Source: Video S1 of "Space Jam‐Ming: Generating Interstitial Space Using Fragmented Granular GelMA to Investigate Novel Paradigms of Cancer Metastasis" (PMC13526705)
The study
The authors make scaffolds from jammed fragments of gelatin methacryloyl (GelMA) hydrogel, soft (about 2.9 kPa) or stiff (about 13.3 kPa), with micrometre-scale spaces between fragments, and use them to study growth and migration of cultured human cells.

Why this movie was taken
HEK293A-4AST TetR cells carry four doxycycline-inducible transcription factors (IKZF1, NFE2, IRF8, BTG2) used to induce the adherent-to-suspension transition. Single cells were embedded and grown into spheroids for 5 days, then doxycycline was added for about 48 h; this movie appears to cover that period. It is greyscale brightfield (oblique illumination) live imaging, without a fluorescent marker. Five fields are shown side by side; the panels are unlabelled, and whether they are different spheroids, scaffolds or focal planes is not stated. The textured surroundings are the GelMA scaffold. The frame interval, the scaffold stiffness and the length of the white scale bar are not stated for this movie.

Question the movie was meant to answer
Does the appearance or arrangement of the spheroids and their cells change over time once doxycycline is present, and if so, how and where?

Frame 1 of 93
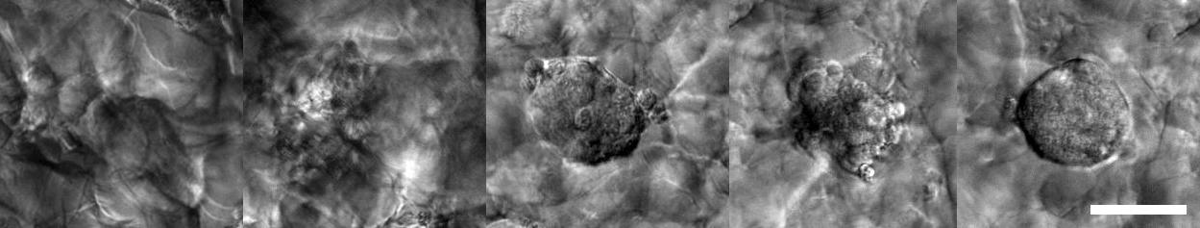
HEK293A cells normally live attached: cadherin junctions hold neighbours together, and integrins can grip gelatin's cell-binding sites. Here single cells have divided for five days among jammed GelMA fragments, so each compact spheroid is probably largely clonal, its outline set by cell-cell cohesion and by the space the gel leaves it. Doxycycline relieves TetR repression and switches on IKZF1, NFE2, IRF8 and BTG2; in earlier work these factors suppressed integrin and matrix genes through YAP-TEAD and released adherent cells, yet the released cells kept growing in clusters, so matrix adhesion fell while cell-cell contact largely survived (PMC10061822). The experiment asks whether that programme loosens a spheroid confined in interstitial space, where shed cells have gaps to enter but must still squeeze through them.

At the start, cohesion still dominates but differs between fields. The fifth field's spheroid is tightly packed, with a smooth boundary that suggests strong cohesion, although a small cell group and a single rounded cell already sit at opposite edges. The third is compact but angular, with small cell clusters at both ends where it probably grew into gaps. The fourth is already lobed, with rounded, refractile cells along one side; these could be weakly attached, dividing or dying cells, and cannot yet be credited to doxycycline. In the first two fields scaffold texture hides cell borders, and the enlarged region shows no cell I can identify confidently.

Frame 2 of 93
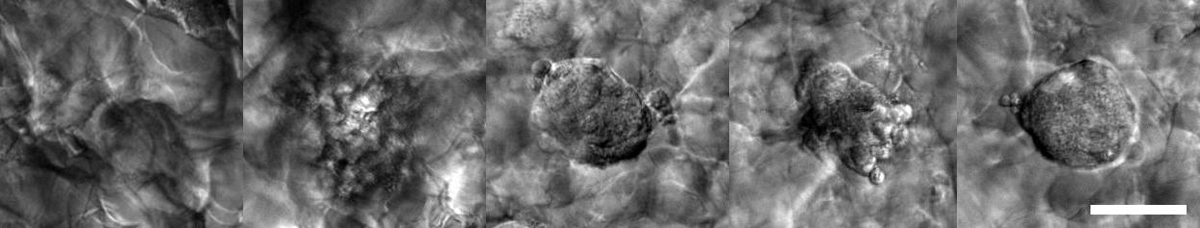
The spheroids keep their cohesion over this first interval, as expected so early. If the 93 frames span roughly 48 h, only about half an hour has passed, enough for doxycycline to enter cells and start transcription but probably too little for the four factors to accumulate and remodel adhesion.

The third and fifth spheroids remain compact, and the fourth keeps its rounded cells on the same flank. These cells stand out more sharply, as does a small cell group just outside the fifth spheroid that was faintly present before, so neither is good evidence of shedding. In the second field the scaffold itself is displaced and a granular mass comes into clearer view, which points to a shift in position or focus rather than cell movement. That mass is probably a loose or irregular cell cluster, so this field may hold cells that I could not identify earlier. The first field still shows none clearly.

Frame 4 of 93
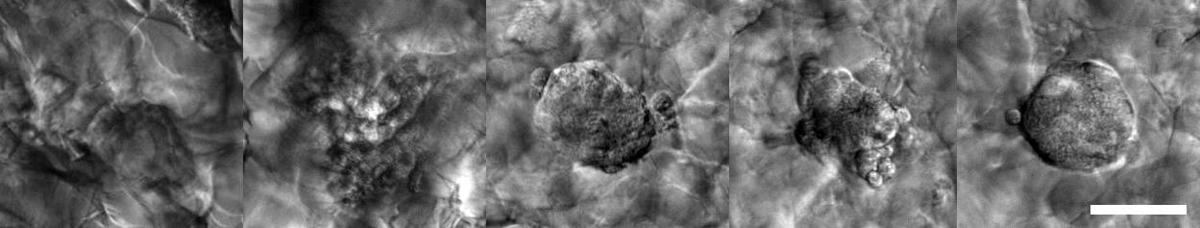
The cells are already motile within and around their clusters, while the spheroids hold together. If the movie spans about 48 h, this interval is roughly an hour, so the activity is probably baseline actomyosin-driven rearrangement rather than the effect of the four factors.

In the second field, the granular mass resolves into lobes with sharper edges, and its lower part changes shape. The nearby gel crease keeps its form but is still settling, by more than half a cell's width, so position and focus explain part of the change; the altered shape within the mass is what makes it a likely living, loosely packed cluster.

The fourth spheroid's rounded cells shift along the same flank and gather toward its tip without leaving, suggesting weak but persistent attachment. Beside the fifth spheroid, the small outlying group now appears as one rounded cell closer to the spheroid's edge, the opposite of shedding; whether cells merged, moved or left focus is unclear. The third spheroid stays compact, with small clusters on both sides, and the first field is still uninformative.

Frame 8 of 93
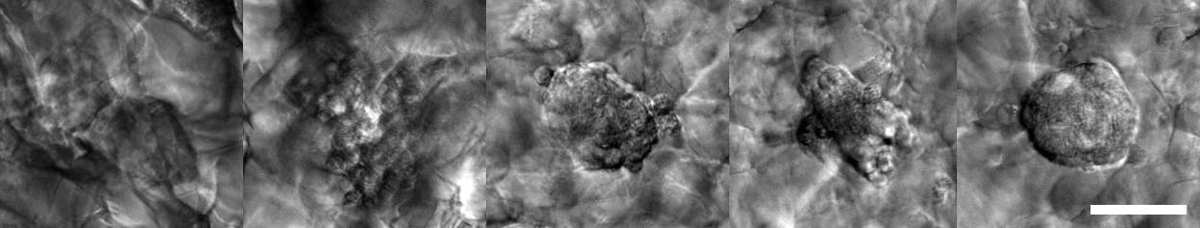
The spheroids are remodelling their surface layers while their cores stay cohesive. At the fifth spheroid's edge, a roughly cell-sized round body sits in a break in the smooth rim, where it has been from the start; it sharpens to a clear outline midway, then turns dark and soft without leaving. Blebs typically last a minute or so, so if frames are about half an hour apart this is more likely a rounded surface cell lodged between the spheroid and the gel, drifting slightly in and out of focus; escape is not shown. The outlying cell on the opposite side also loses definition but remains next to the spheroid.

The third spheroid's lower margin becomes knobbly, suggesting that surface cells are rounding or dividing there, while its side clusters stay attached. In the fourth, the rounded flank cells blur into a lumpier mass and the opposite lobe becomes more distinct, with no net dispersal. The second field's cluster keeps rearranging; the first remains uninformative. This could still be baseline motility, since induced factors may only be starting to accumulate.

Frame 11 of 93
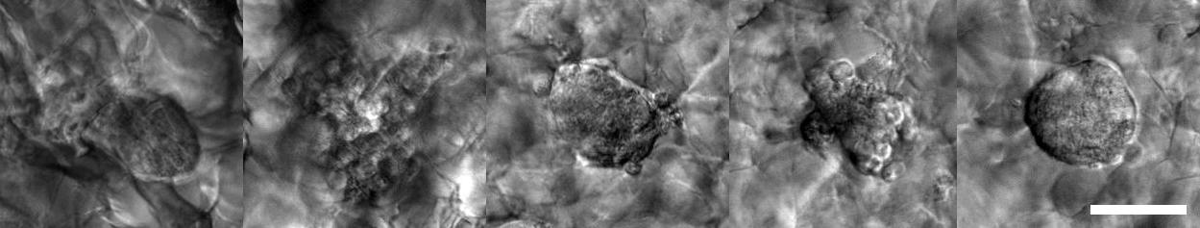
Cohesion still dominates, but the cells respond differently depending on the space around them. In the second field, cells occupy a lane beside a straight gel edge, and a rounded profile appears near its far end, then loses definition as the lane fills with granular cell texture. They are probably working along a gap between fragments, although some may have come into focus.

The fifth spheroid keeps a round, smooth main outline, as expected if cortical tension and cadherin adhesion hold surface cells in, but the rounded cell at its rim persists and shows a clear outline again, so it has not been drawn back. The third smooths, while its corner cell rounds out and then fades. In the fourth, a cell rounds up at the tip of the upper lobe, perhaps entering mitosis or losing attachment; the flank cells stay in contact.

I was too cautious about the first field: its oval body now shows a crisp outline and granular interior, so it is probably a compact cell mass. If the movie spans 48 h, this is about five hours in, and no sustained shedding is evident.

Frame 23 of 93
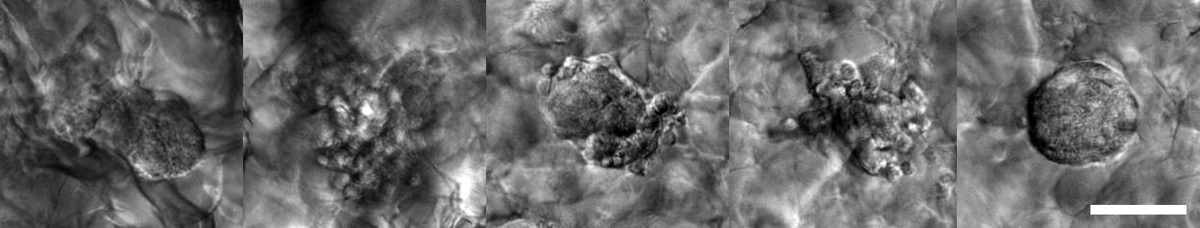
The cells are loosening from one another at the margins of the third and fourth spheroids, giving the first sustained change in cohesion. In the third, rounded cells collect at the upper corner and then along the lower flank, until a knobbly collar surrounds a still-compact core. The fourth breaks up further into rounded cells and extends a lobe on its upper side. On its left flank, one round cell pushes out ahead of another midway and stays at the tip of a short file that lengthens into the scaffold, probably along a gap; a granular round body also stands just off its lower right tip. The second field's cluster also resolves into separate rounded cells, though focus may contribute.

If the movie spans 48 h, this is about 11–12 hours in, plausibly late enough for the four factors to have begun weakening integrin adhesion and cortical spreading. Mitosis, apoptosis or growth into gaps could also round cells, and no untreated spheroid is shown. Most rounded cells remain in contact, so this is loosening rather than dispersal.

The fifth spheroid briefly buds at its lower edge, then smooths again, so the response is uneven. The first mass stays compact; a rounded, cell-sized bulge forms at its neck and then flattens into its shoulder.

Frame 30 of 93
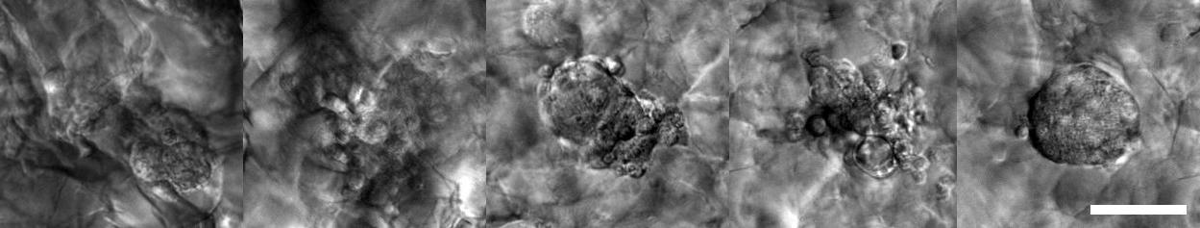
The loosening now reaches beyond the surface cells. In the third field, a cleft deepens between the rounded main body and its lower lobe, so the core I called compact is separating into domains. A rounded cell emerges on the upper margin and stays perched there, while smooth round cells on the opposite flank and lower edge turn granular and knobbly. That suggests blebbing, either from weakened cortex-matrix attachment or from apoptosis.

The fourth cluster opens furthest, and its left-flank cells make the first real excursion: midway, the leading round cell and a neighbour move out along the lane until a gap separates them from the heap, and then, turning granular, they draw most of the way back. Such a reversal fits weakly held cells sliding in a confined space better than steady crawling. Round cells become distinct around the rest of its edge, and a large, thin-rimmed vesicle swells at its base, which may reflect swelling or cell damage. A small angular body also appears abruptly above the cluster, more like debris or a cell entering focus than one seen leaving.

The first mass loses its smooth surface and becomes cobbled, although it and the nearby gel also shift. The fifth remains cohesive, with a small outgrowth on one side. If the movie spans 48 h, about 15 hours have passed, compatible with induced adhesion loss but not proof of it.

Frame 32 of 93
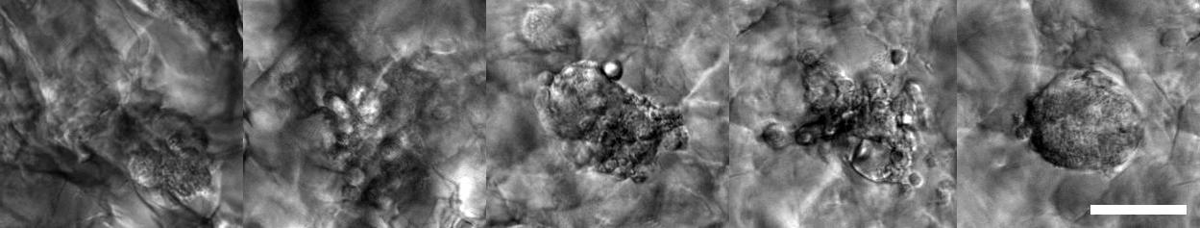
The fourth cluster's left-flank cells shuttle along their lane rather than march out of it. The granular cell is first drawn back against its dark-rimmed neighbour, then moves out by more than its own diameter in one step, with the neighbour shifting out behind it, to about the reach it had earlier. The whole field shifts slightly at these steps, but far less than the cell moves and in another direction, so the motion is real. Whether the leading cell has fully detached is unclear. The small body above the cluster stays put, looks angular and has fine granules beside it, more like a dying cell or debris.

The vesicle at this cluster's base loses its round outline and becomes broad and creased. It may therefore be a deformable fluid-filled space rather than a swollen cell.

The third spheroid's perched cell becomes a bright, sharp sphere, consistent with mitotic rounding or weakening attachment, but stays in contact. The cleft below it blurs, so its domains remain coupled. The fifth spheroid stays cohesive.

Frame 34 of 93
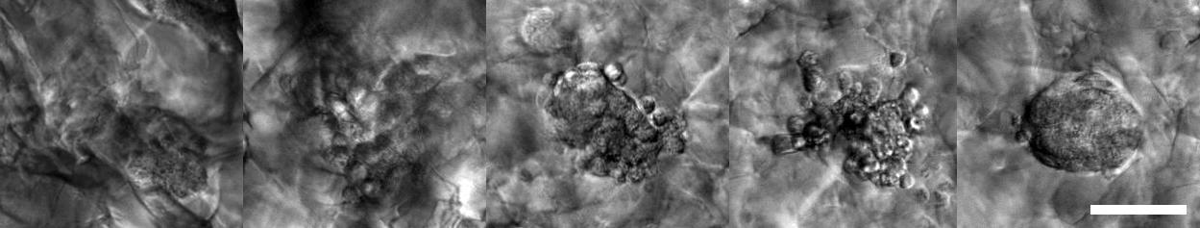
The fourth cluster has lost its vesicle and is now mostly a heap of rounded cells. Most of the change comes in one step: the creased vesicle at the base and a translucent upper lobe give way to grape-like cells, which then only rearrange. The nearby gel shifts by only a small fraction of a cell and stays equally sharp, so a general focus change is unlikely. A fluid-filled space probably drained as the cells around it lost their seal, although cells rolling over it could also hide it.

Outward movement on the left flank does not continue. The leading cell first draws slightly back, then a stretched profile lies between two parallel edges, perhaps a cell squeezed into a gap, while rounded neighbours crowd behind. On the upper side, cells line up in a short column.

The third spheroid loosens more gradually: its perched sphere dulls but stays attached, and another rounded cell emerges along the same margin. The fifth remains cohesive, so loosening still differs between fields.

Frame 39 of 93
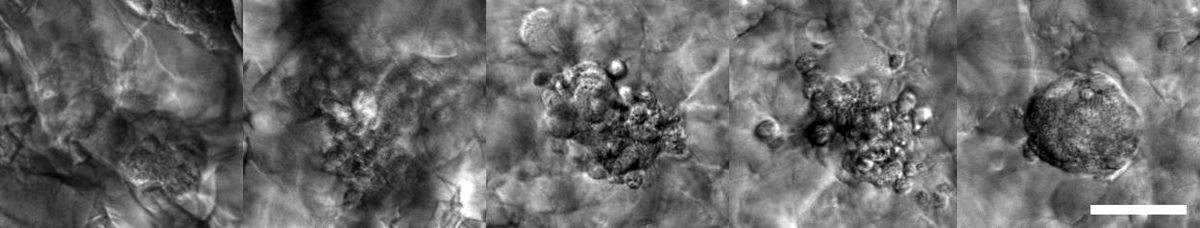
The fourth cluster now releases cells into the scaffold, the clearest detachment so far. On its left flank, the stretched profile gives way in one step to a rounded group. By the next step, rounded cells lie beyond a visible gap, while a dark round cell stays at the heap's tip. The outlying cells then change position and sharpness too much between frames to follow individually, but one round cell remains separate at the end. A round body also stands clear of the lower right tip and settles slightly further out, and a faint, defocused one appears above the upper column and stays there; these may be other shed cells. Movement this irregular suggests weakly anchored cells shifting or drifting in the gaps, rather than steady crawling.

The third spheroid loosens more gradually: rounded cells bulge from its left flank, and its granular body resolves into grape-like units, so the loosening now extends across the body. Its perched sphere stays attached, which makes a brief mitotic rounding less likely.

The fifth keeps its smooth boundary, although round profiles emerge within it and small cells persist at its edge. Shadows in the neighbouring gel are defocused and do not show invasion. About 20 hours in, if the movie spans 48 h, this timing fits induced adhesion loss.

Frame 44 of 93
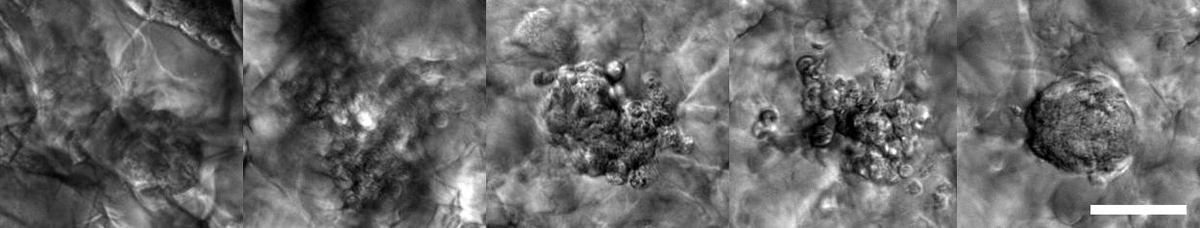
The spheroids keep loosening, and the third now divides internally. Small rounded cells first multiply along its right flank, then that flank turns granular and frothy as a dark cleft cuts it off from the smoother left body. Cells there are probably losing compaction with their neighbours, but so coarse a texture also fits blebbing or apoptosis. Its perched spheres remain attached throughout, so rounding alone does not free a cell.

The fourth cluster retains cells outside it: the single cell on its left is replaced by a small, changing group of two or three rounded bodies, and a round cell stays beyond its lower right edge. Separated cells therefore lie on more than one side and do not travel far. The upper column becomes a chain of distinct, dark-rimmed cells.

The fifth spheroid begins to change at its surface and within. A cell-sized knob pushes through the smooth lower margin and persists to the end of the interval, the first lasting break in that rim since recording began. Near the upper side, two or three round profiles sharpen and partly fade without emerging, perhaps vacuoles or internal rounded cells.

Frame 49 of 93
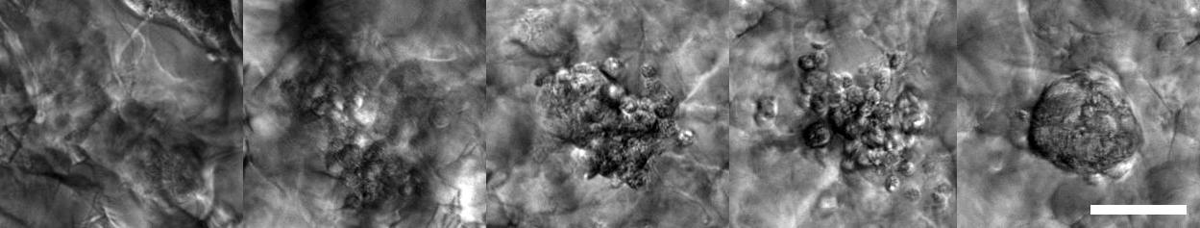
The third spheroid's loosening has advanced from a frothy flank to separate, rounded cells. Over the first two steps, the coarse right flank resolves into smooth spheres that spill across the dark cleft, and one cell then rounds up at its outer tip and stays there. This weakens my blebbing-or-apoptosis reading for most of that flank: intact cells losing compaction fit better. In earlier work the four factors suppressed integrin and matrix genes but spared cell-cell contacts (PMC10061822), and in other tumour spheroids integrin-fibronectin bonds add cohesion indirectly (PMC3184095), so losing matrix may round cells while cadherins still hold them in a bunch. The left body roughens but still holds together.

In the fourth cluster, the cells keep rearranging as a loose heap of spheres, and its upper chain shortens into a few rounded cells. The outlying group on the left dwindles to one or two bodies without moving steadily away, so shed cells seem to linger in the gaps.

The fifth spheroid keeps the knob at its lower rim and changes further inside. Several small round profiles gather near its upper side, then blur into creased texture, while the margin becomes slightly angular. Internal cell rounding or vacuoles could explain this; no cell escapes. In the first mass, a granular seam appears and fades, too indistinct to call splitting.

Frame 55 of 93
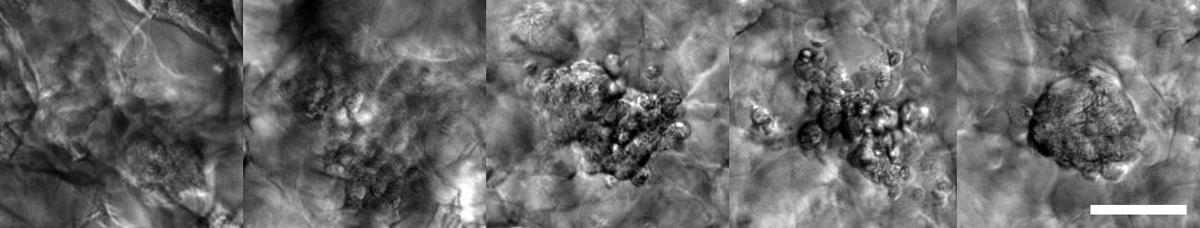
Loosening spreads along the surface of even the most cohesive spheroid. The fifth spheroid's single knob is joined by several bumps along its lower edge, its outline turns angular, and its surface becomes cobbled as cell-sized domains emerge. Its cells are probably rounding while their contacts hold, and none escapes. About 28 hours in, if the movie spans 48 h, it may simply be responding later than its neighbours.

In the third, the left body that had only roughened now looks grape-like across much of its face, while the right-flank cells stay bunched against it. At its upper corner, however, a small cell that had stayed attached rounds up and moves clear over the last steps, the first separation I can follow from this spheroid. Looser cells therefore mostly stay together, perhaps because residual adhesion or the surrounding gel holds them, but single cells can come free at an edge.

The fourth heap opens into larger, distinct spheres and extends a lobe downward. Its outlying group on the left becomes bright, granular and irregular, so some shed cells may be blebbing or dying rather than surviving in suspension.

The first mass shows shifting internal lobes that come and go, with no lasting split.

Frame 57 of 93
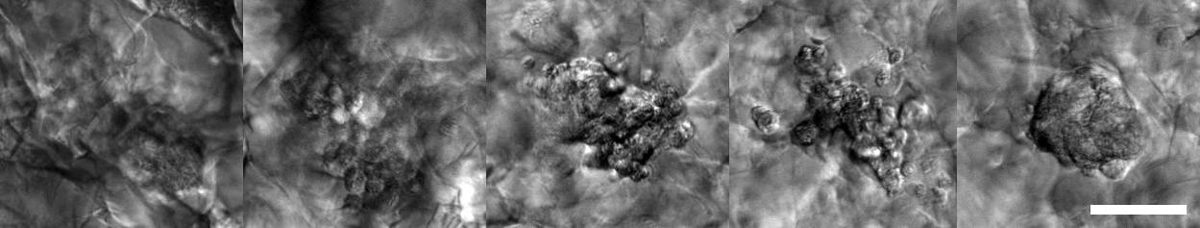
Cells in the third spheroid keep rearranging as cohesive groups rather than dispersing one by one. Between the left body and the looser right flank, cells shift into oblique bands separated by dark clefts, and the lower part of the left body loses definition. The groups probably slide where junctions have weakened, although some cells may simply leave focus. Along the lower margin, the cells still end at straight edges, suggesting that the gel limits how they can spread.

In the fourth field, the irregular outlying group becomes a more compact, rimmed oval and stays in place. This weakens my suggestion that those cells are dying; they may have re-clustered, but their viability remains unknown. The main heap's lower lobe narrows without releasing a clear new cell.

The fifth spheroid keeps its lumpy lower rim, so that surface change persists, still without escape. Rounded cell outlines become clearer low in the second field's cluster, consistent with looser packing or a focus change.

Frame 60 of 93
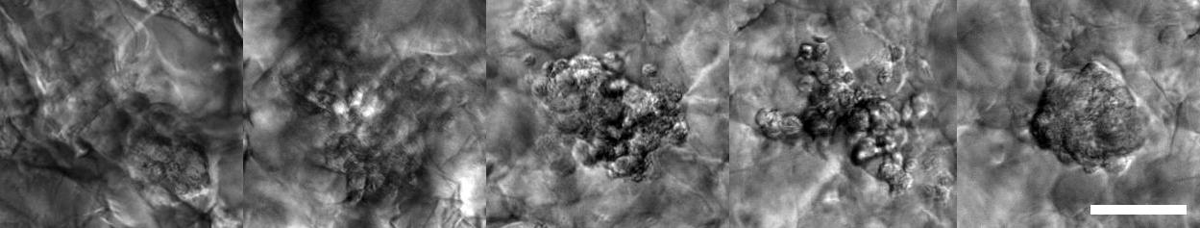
The loosened cells regroup as readily as they leave. In the fourth field, a round cell at the heap's left tip moves outward and stops next to the outlying oval, and by the end they form one short chain that nearly bridges the earlier gap. This supports re-clustering of shed cells: residual cell-cell adhesion or a shared gel channel probably keeps them together.

In the third field, rounded cells again define the lower left body, so the blurring I noted there was probably rearrangement or focus, not lasting loss. One perched sphere sinks toward the central cleft, while a small round body stands clear above the right flank, and the small cell freed at the upper corner stays apart.

The fifth spheroid gives up its first cell that can be followed outward. A bulge forms on its upper left rim in the first step, rounds up just outside the rim in the next, and stands as a ring-edged sphere beside it by the end. The loose cell at the left edge is still in place when this one appears, so it is a different cell. Its surface otherwise divides briefly into broad domains, then partly smooths, with the lower rim still knobbly. The first mass becomes more clearly lobed, with rounded profiles along its upper side, a possible late loosening.

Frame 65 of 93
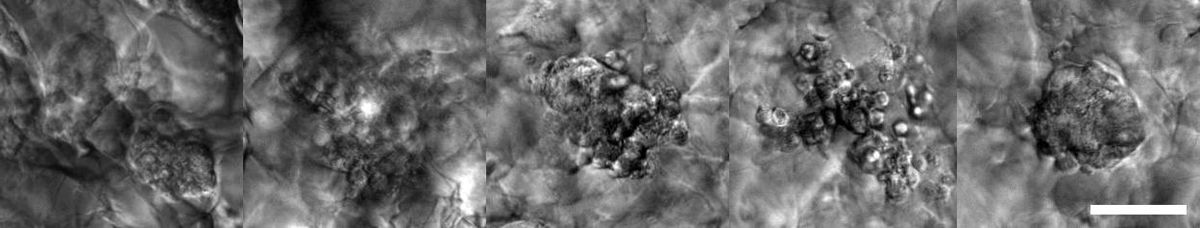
The fourth cluster now opens on a second side. Along its right flank, a hazy round profile sharpens into a ring, then gives way over the last steps to several bright, smooth bodies separated from the heap, while the neighbouring lower lobe divides into distinct spheres. High refractility fits rounded, weakly spread cells, so these are probably newly loosened cells collecting in a gap, although some may have entered focus. The left chain stays in place, but its outermost body becomes bright and rimmed; its viability remains unknown.

The fifth spheroid's released cell moves about one cell diameter further from the upper left rim, then lodges against a gel edge and turns granular: it has left the spheroid's surface, but not the neighbourhood. A groove sets a lower collar apart from the main body; it deepens early and persists, suggesting that groups of cells slip past one another there, and a rounded cell starts to bulge through the lower rim at the end.

The third stays bunched despite its loosened cells. The first mass shifts its lobes, but the round profile on its upper side persists and its lower part turns coarser, so the late loosening I suggested gains some support, with focus still a caveat.

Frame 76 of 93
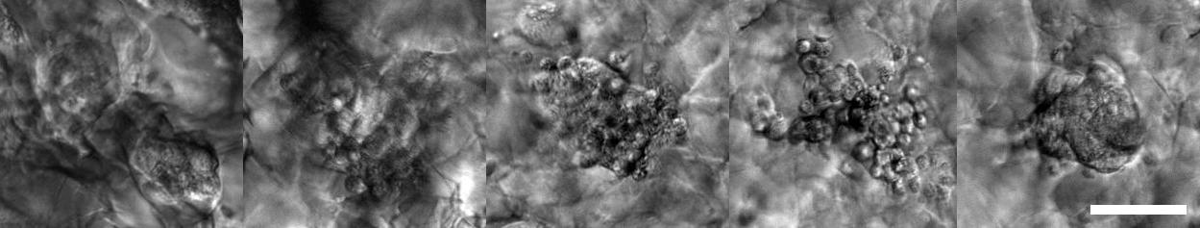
Loosening now reorganises even the most cohesive spheroid from within, while the loosest cells pack together instead of scattering. In the fifth field, the surface folds into broad lobes: a cleft cuts into the right side midway through and a dark, crescent-shaped lobe curls around the main body by the end, with smooth bulges along the upper rim. Cells there probably still adhere within groups while the groups slip past one another. The cell that bulged from the lower rim rounds up just outside it in the first step and stays lodged there, and the cell released earlier remains against its gel edge, so freed cells settle close by.

In the fourth, the separated bright bodies on the right flank and the lower lobe are progressively joined by intervening spheres until they form one grape-like raft. I read those bodies as newly loosened cells collecting in a gap; they now look more like the edge of an expanding, loosely packed group. The left chain's cells keep changing but stay beside the heap.

The third's left body loses definition as its centre becomes more finely grape-like, though defocus may contribute, while rounded cells stay perched above and a second small body appears beyond the one standing off its upper corner. About 39 hours in, if the movie spans 48 h, adhesion loss still outpaces dispersal.

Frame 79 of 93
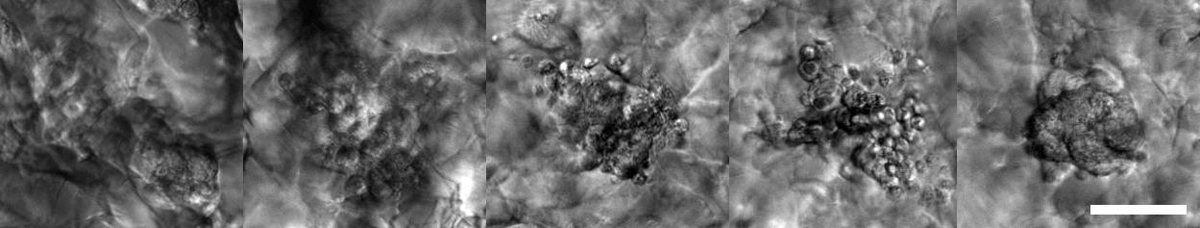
The spheroids keep rearranging within their existing bounds, without a new burst of shedding. In the fifth field, the dark crescent-shaped lobe shrinks to a patch on the right while the lower rim becomes scalloped. The curled fold was therefore transient, but the body does not regain its smooth surface; groups of cells probably still slide along weakened junctions while cohesion holds them together.

In the fourth field, the raft on the right persists as distinct spheres, while thin-rimmed round cells line up in the upper column. The outlying left chain is bright at first, then fades to a faint trace over the last two steps. Its cells may have moved deeper into the gap, left focus or deteriorated, so their lingering beside the heap no longer looks secure.

The third spheroid's left body blurs again, but rounded cells stay along its upper margin. The first mass only shifts its granular internal domains; a small dent in its right rim fills within one step, and its boundary against the gel holds.

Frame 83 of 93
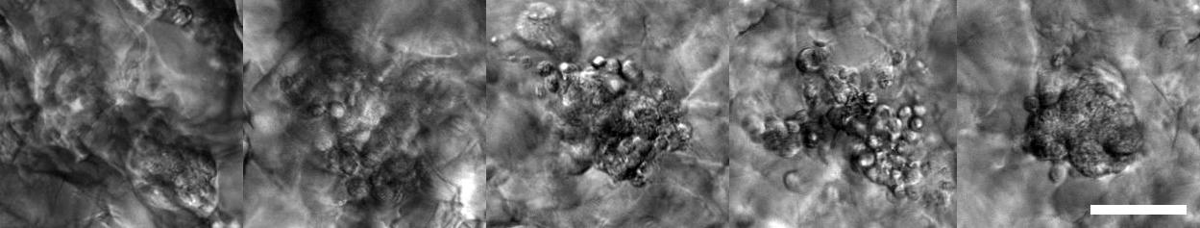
Rounded cells now stand further apart at the fourth cluster's edges, and one is clearly outside it. The left chain regains substance as granular cells, then swells into bright, ring-edged spheres, so its fading was mostly defocus or movement in depth; I was wrong to suggest it might be lost. Midway, a smooth round cell appears below this chain, apart from the heap, and stays there. It is a good shedding candidate, though its abrupt arrival, after only a smeared arc at that place, suggests that it drifted into focus. The right-hand raft opens into separate spheres, consistent with further loss of compaction.

The fifth spheroid divides into rounded lobes, and its dark right-hand fold returns. The small round cell lodged beneath its lower rim is still there, and another rounds up at the left edge by the end, so cells now sit loose on several sides without travelling.

In the third, a smooth lobe bulges from the lower left body, then blurs, while spheres line the upper margin more distinctly without dispersing. In the first field, a crisp, round cell turns up in a gel crevice away from the mass and stays; its origin is not seen.

